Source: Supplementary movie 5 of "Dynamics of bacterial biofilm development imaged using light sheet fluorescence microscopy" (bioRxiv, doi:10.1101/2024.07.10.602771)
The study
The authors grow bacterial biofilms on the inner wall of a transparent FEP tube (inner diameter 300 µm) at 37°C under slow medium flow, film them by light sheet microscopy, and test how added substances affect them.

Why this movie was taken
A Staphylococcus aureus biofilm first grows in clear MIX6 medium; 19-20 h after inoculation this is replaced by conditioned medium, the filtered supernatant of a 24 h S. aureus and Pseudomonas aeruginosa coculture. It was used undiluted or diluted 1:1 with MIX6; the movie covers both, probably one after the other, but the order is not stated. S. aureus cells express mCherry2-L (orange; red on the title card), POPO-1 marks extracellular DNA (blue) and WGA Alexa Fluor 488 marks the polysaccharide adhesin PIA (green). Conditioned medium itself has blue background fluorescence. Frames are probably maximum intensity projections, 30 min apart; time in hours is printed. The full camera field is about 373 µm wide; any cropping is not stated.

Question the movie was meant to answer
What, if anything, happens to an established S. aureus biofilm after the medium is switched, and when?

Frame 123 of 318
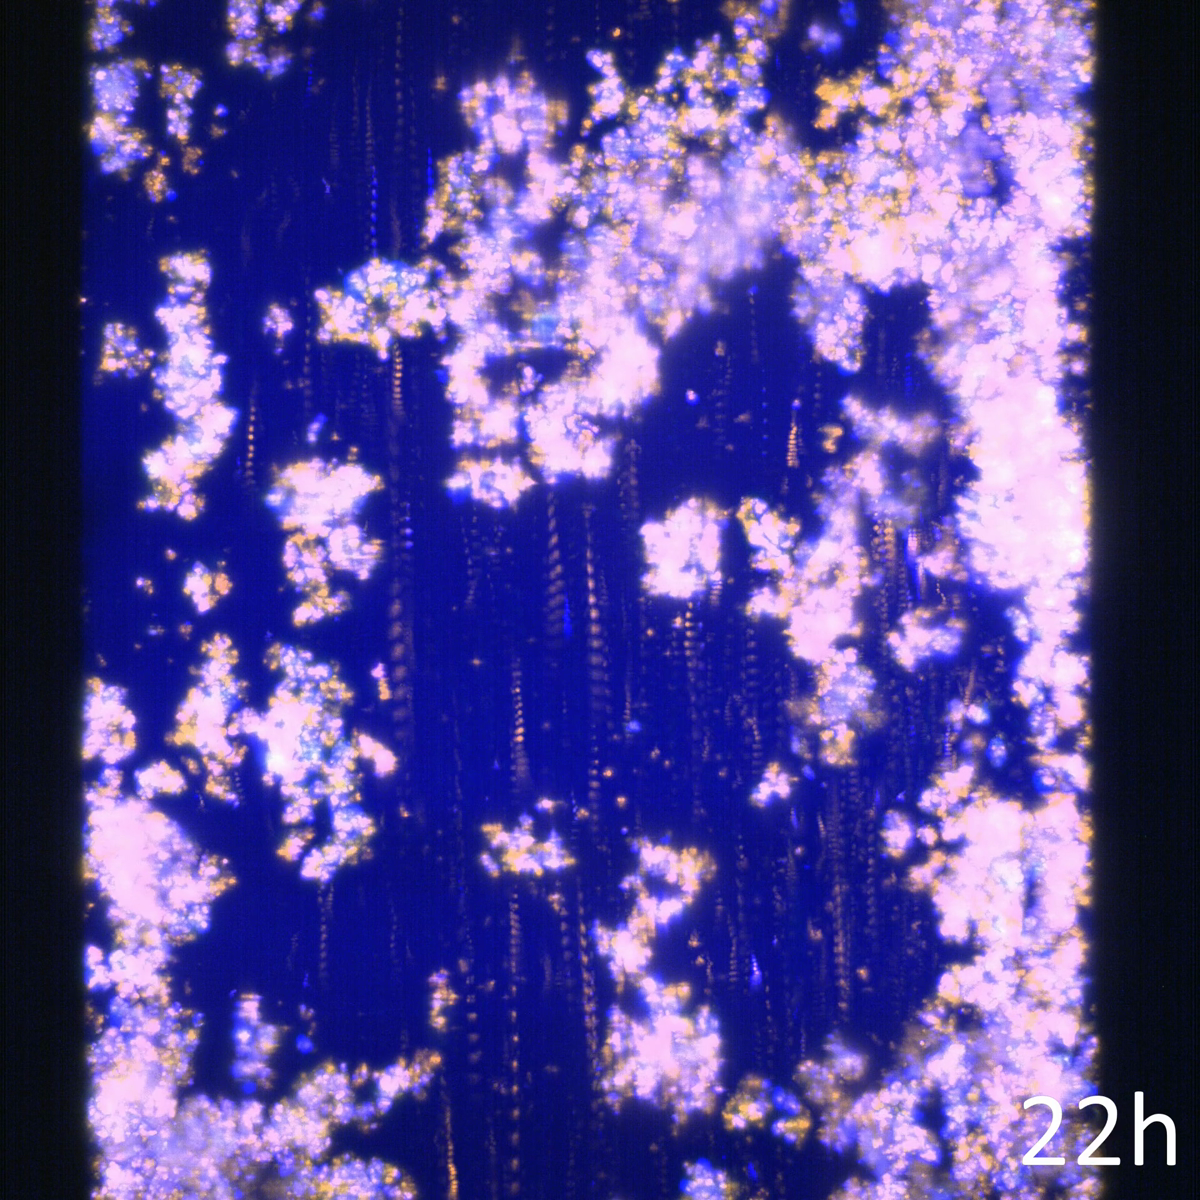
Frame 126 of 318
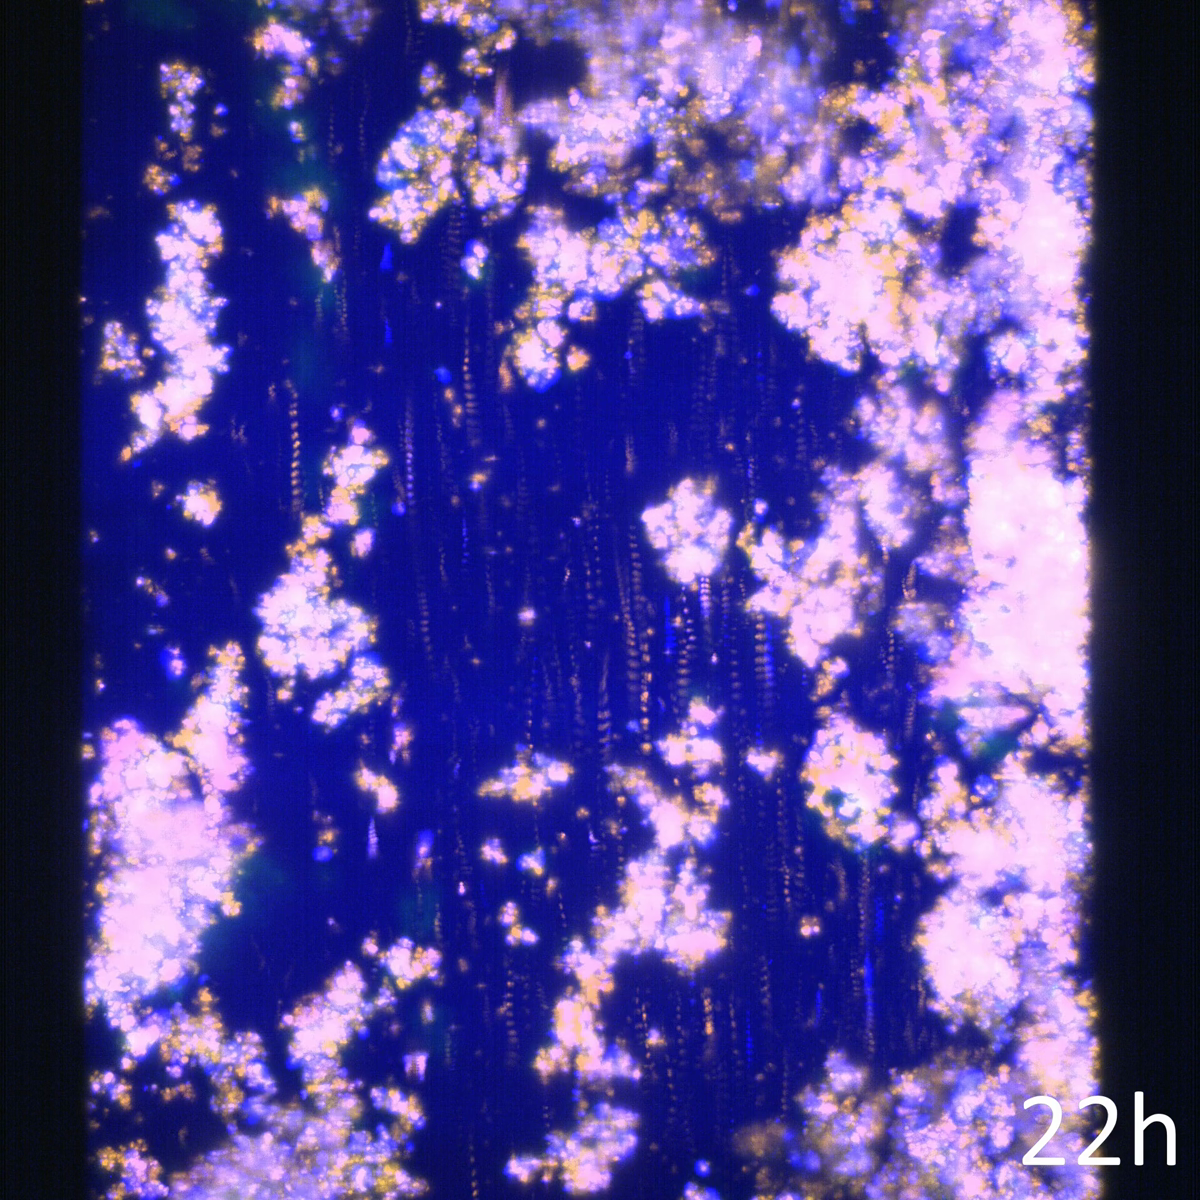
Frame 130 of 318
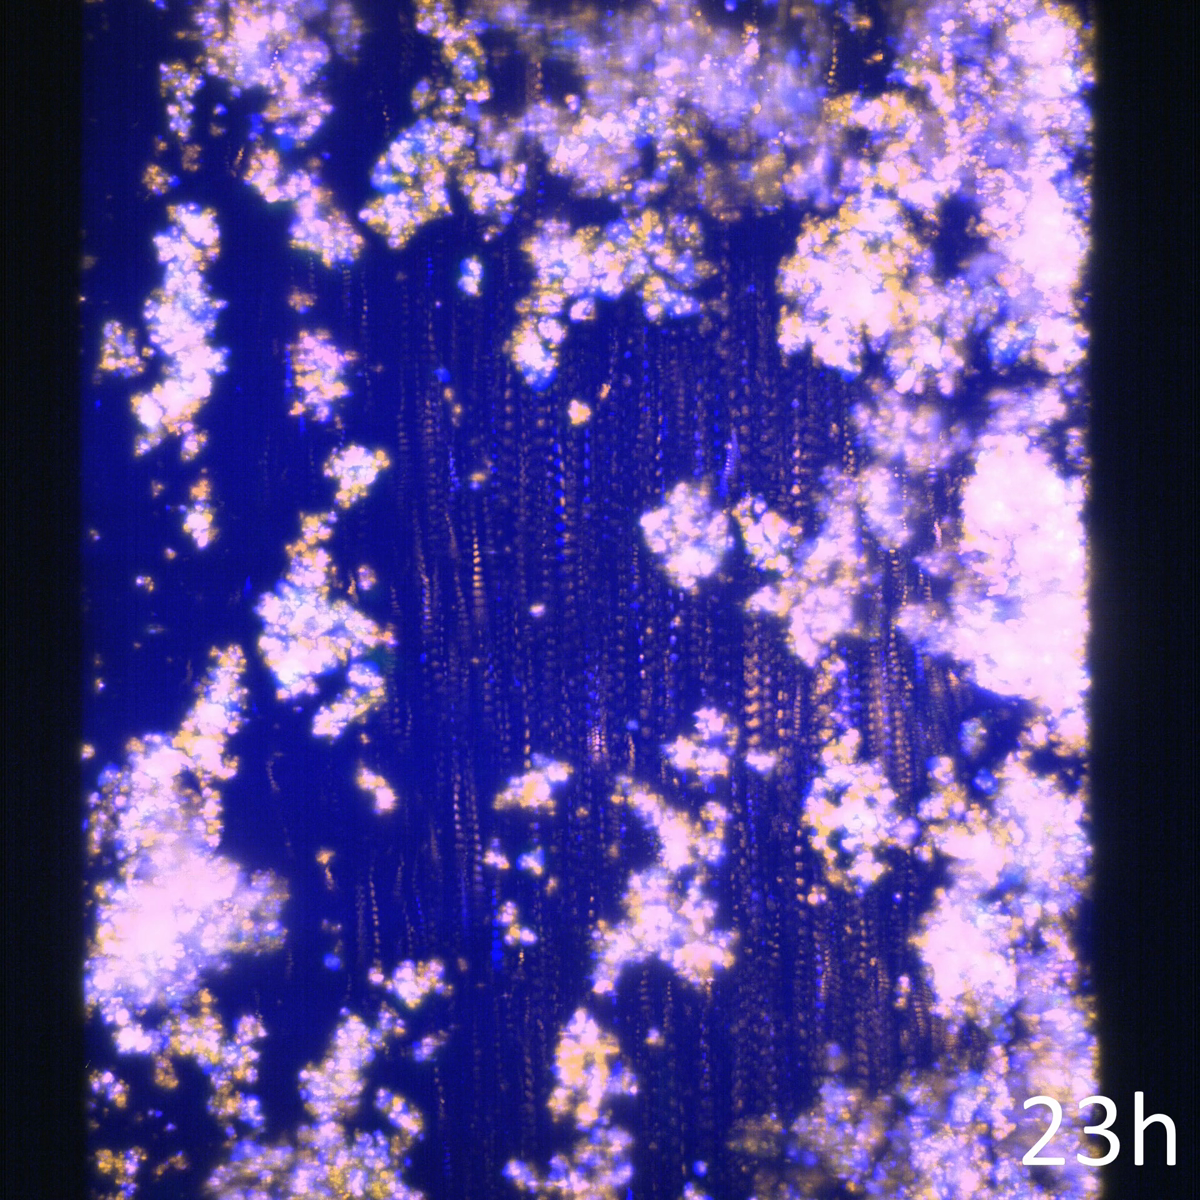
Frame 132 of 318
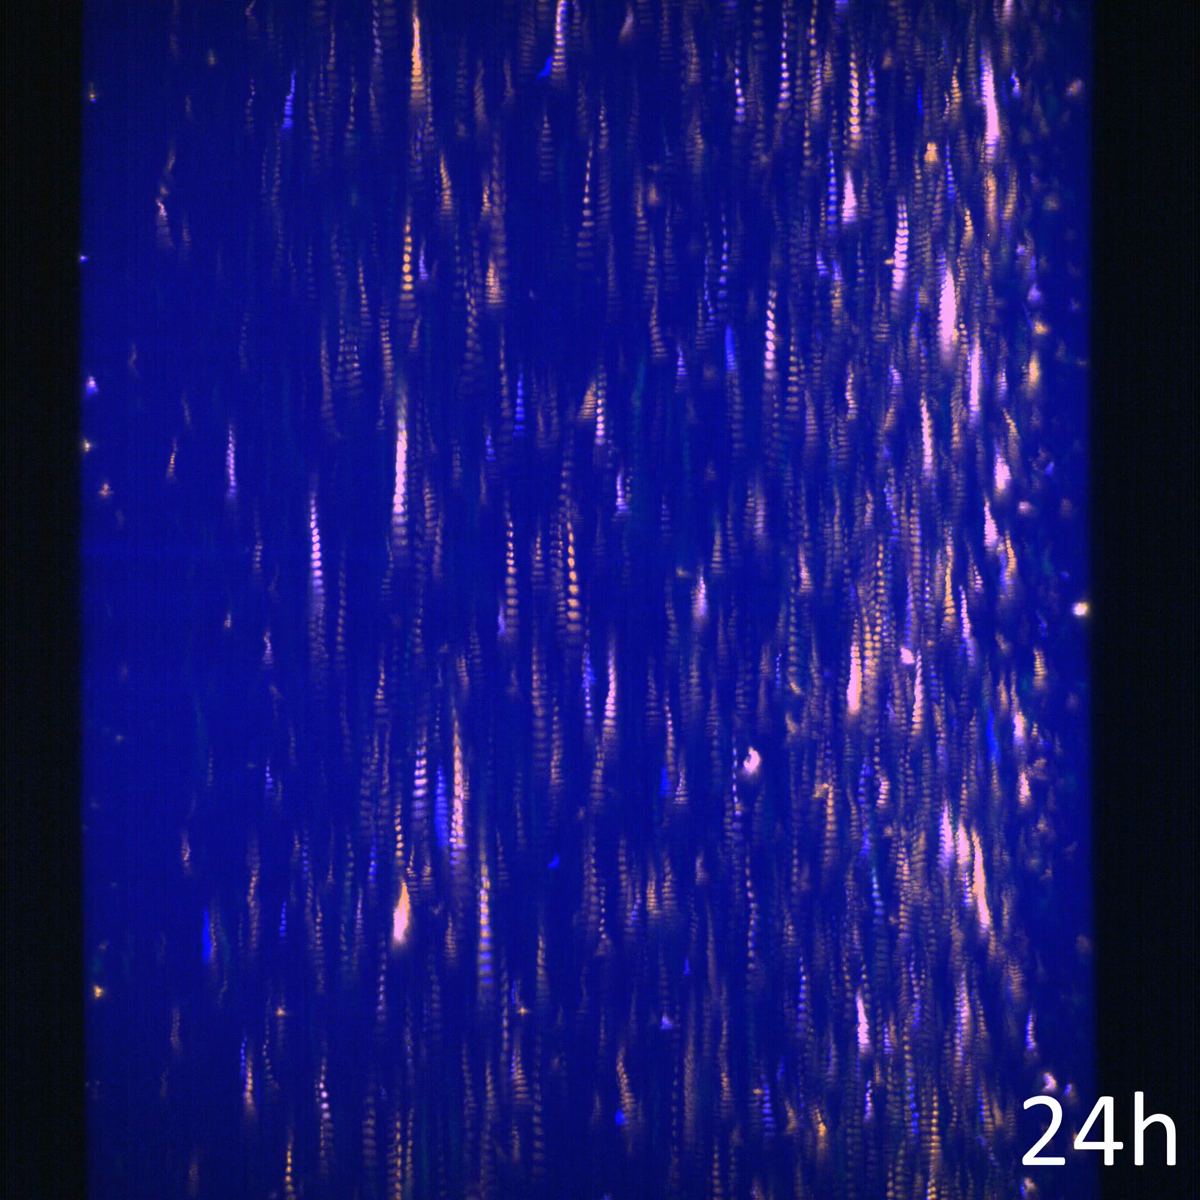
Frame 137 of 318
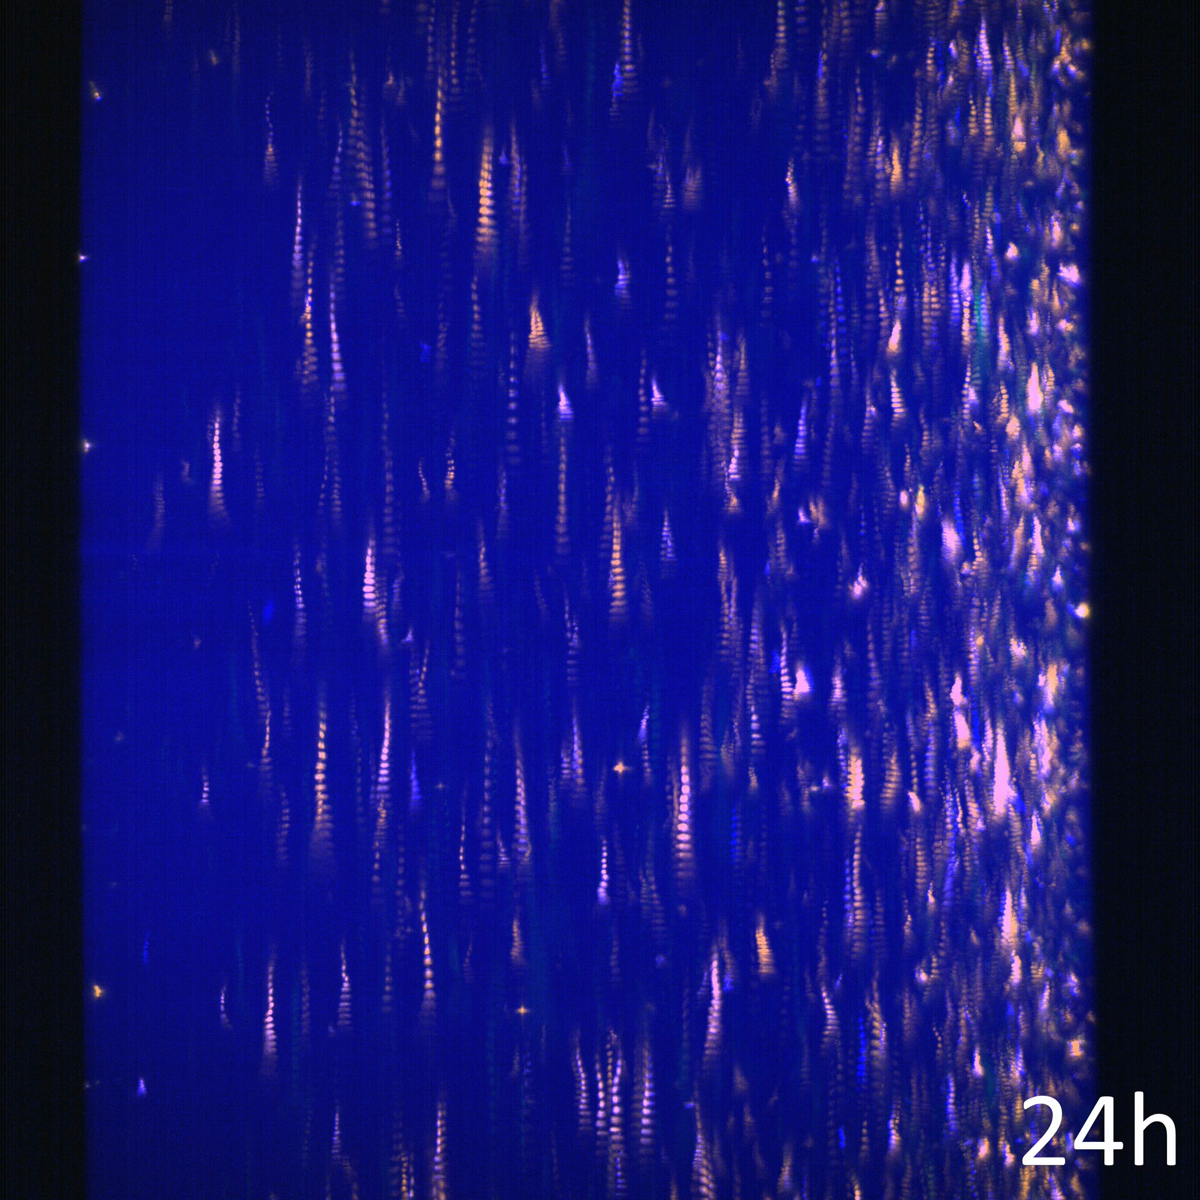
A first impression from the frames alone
Established biofilm leaves the wall all at once after hours of apparent tolerance. Seen: large colonies and the dense right-wall mass are present at 23 h and gone at 24 h, leaving only tiny specks and no WGA-rich footprint. The second run has colonies in the first 33 h views and an empty wall by 34 h. The delays after filtrate background appears are about 7 h undiluted and 11 h at 1:1. Inference: a slow loss of anchorage ends in a threshold mechanical failure at or very near the wall, since a cohesive failure higher up should leave a basal layer. Known: P. aeruginosa proteases and rhamnolipids and S. aureus nuclease and proteases can weaken staphylococcal biofilm. A bubble or flow surge is not excluded, and there is one run per dose.

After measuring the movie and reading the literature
Treated biofilm vanishes within half an hour
In both filmed runs an established Staphylococcus biofilm disappeared from the filmed tube segment between two half-hourly pictures, hours after medium from a mixed bacterial culture reached it; the authors already report this dispersal, and neither its cause nor its final trigger can be told from the movie.

An established S. aureus biofilm met cell-free medium from a coculture with P. aeruginosa. The first reader noted that it left the wall all at once after hours of apparent tolerance.

The disappearance is real in 2 of 2 runs. In the undiluted run the area of bright cells is 0.355 at 23 h and 0.035 at 24 h. In the 1:1 run colonies are present at 33 h and gone at 34 h. Fixed structure was detected in 6 of 6 picture pairs before loss and 0 of 4 after; the test would miss fewer than about 100 to 400 small specks. The end of run 1 recycles only two pictures.

The authors already report it: the film dispersed after 7 h, and Fig. 8c,d show emptied tubes at T+7h and T+9h. The longer delay at 1:1 rests on one run per dose and a slower arrival of the blue medium.

'Tolerance' is only partly right. Run 1 stops expanding after exposure, while run 2 continues to gain red area. Run 2 colonies also loosen and creep, but this begins with a jolt at the medium change, and similar loss of match occurs late in untreated film.

The cause is untested. Three of 3 exposed S. aureus runs, including HQNO, cleared abruptly and 1 of 1 unexposed run did not; both cocultures behaved differently, one eroding slowly and one keeping its colonies. That fits weakening by the treatment, with a mechanical load finishing it (about 45%). By my estimate steady shear at the stated flow is about a hundredfold below the film's own weight in the near-vertical tube (inference).

I looked for a trigger. The whole field jolts along the tube at medium changes and again shortly before each loss, but jolts that close to the end would arise by chance with probability 0.37 and 0.20. A shift in the untreated film, which I first took as a comparable jolt survived, looks largely like repositioning of the tube. A bubble or surge alone, or chemical loss of anchorage alone, therefore remains open, and projections at 30 min spacing cannot say whether failure was at the wall or just above.

Related losses are known: agr-dependent sloughing over 1-2 days (PMC2329812) and surfactant removal within 30 min (PMC4909806). What is left beyond the source is the single-interval loss and the unexplained jolts, worth a repeat with logged flow.

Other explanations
1. Bubble or flow surge alone (about 25%). For: separate colonies vanish together; Movie 6 transient. Against: 3 of 3 exposed and 0 of 1 unexposed S. aureus runs cleared; bubble trap fitted; no bubble seen. PMC5460265: a bubble hardly affected 12 h P. aeruginosa biofilm (other species).
2. Biochemical threshold loss of anchorage without a trigger (the first reader's inference; about 20%). For: delayed, complete, no colony residue. Against: all colonies would have to fail within one 30 min interval. Wall versus just-above-wall failure is not resolved.
3. agr-dependent dispersal from glucose loss or autoinducing peptide: a possible route to weakening within the best account or rival 2, not counted separately. PMC2329812 saw it over 1-2 days; the 1:1 dilution is only a partial nutrient control.
4. Editing, stage or field change (about 10%). For: recycled end frames; the tube was evidently moved in Movie 1. Against: tube edges, blue level and printed time continue in both runs, and Fig. 8c,d show the same end states.
For the jolts alone: uneven displacement speaks against a simple stage shift, but axial tube movement combined with matching errors is not excluded.

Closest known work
Nearest: the source preprint (10.1101/2024.07.10.602771, opened): same loss, same delay; left as new is only the one-interval loss, no colony residue detected, and unexplained jolts.
PMC2329812 (opened, passages): S. aureus flow-cell biofilm sloughs over 1-2 days after autoinducing peptide, or after glucose depletion, agr-dependent. Same: delayed loss under flow. Differs: slower, no P. aeruginosa products.
PMC4909806 (opened, passages): rhamnolipid plus caprylic acid removes more than 90% of biofilm in 30 min under flow. Differs: purified agents, faster flow, no lag of hours.
PMC5460265 (opened, passages): bubble strips young but not 12 h P. aeruginosa biofilm; bears on the bubble rival.
PMC6170446 (search result only): P. aeruginosa supernatant disperses sulfate-reducing bacterial biofilm.
PMC2824698, PMC3900594 (search results only): HQNO or P. aeruginosa supernatants stimulate S. aureus biofilm, the opposite direction.

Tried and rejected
Jolts as the trigger: chance test P = 0.37 and 0.20, not supported. Control jolt as proof that untreated film withstands jolts: withdrawn after viewing it. Bead spacing as a flow measure: first version hit its range limit, second (11-13 to 8 px in run 1) is confounded by the visible cells changing. Whole-frame registration: uninformative for deforming colonies. Jolt counts in Movie 6 and late Movie 1: local match too low, or texture saturated. Red area after loss in run 2: not valid. General halt of growth: run 2 contradicts it by red area. Static overlap would miss fewer than about 100-400 fixed specks. Absence from print is not claimed; seven searches were made.

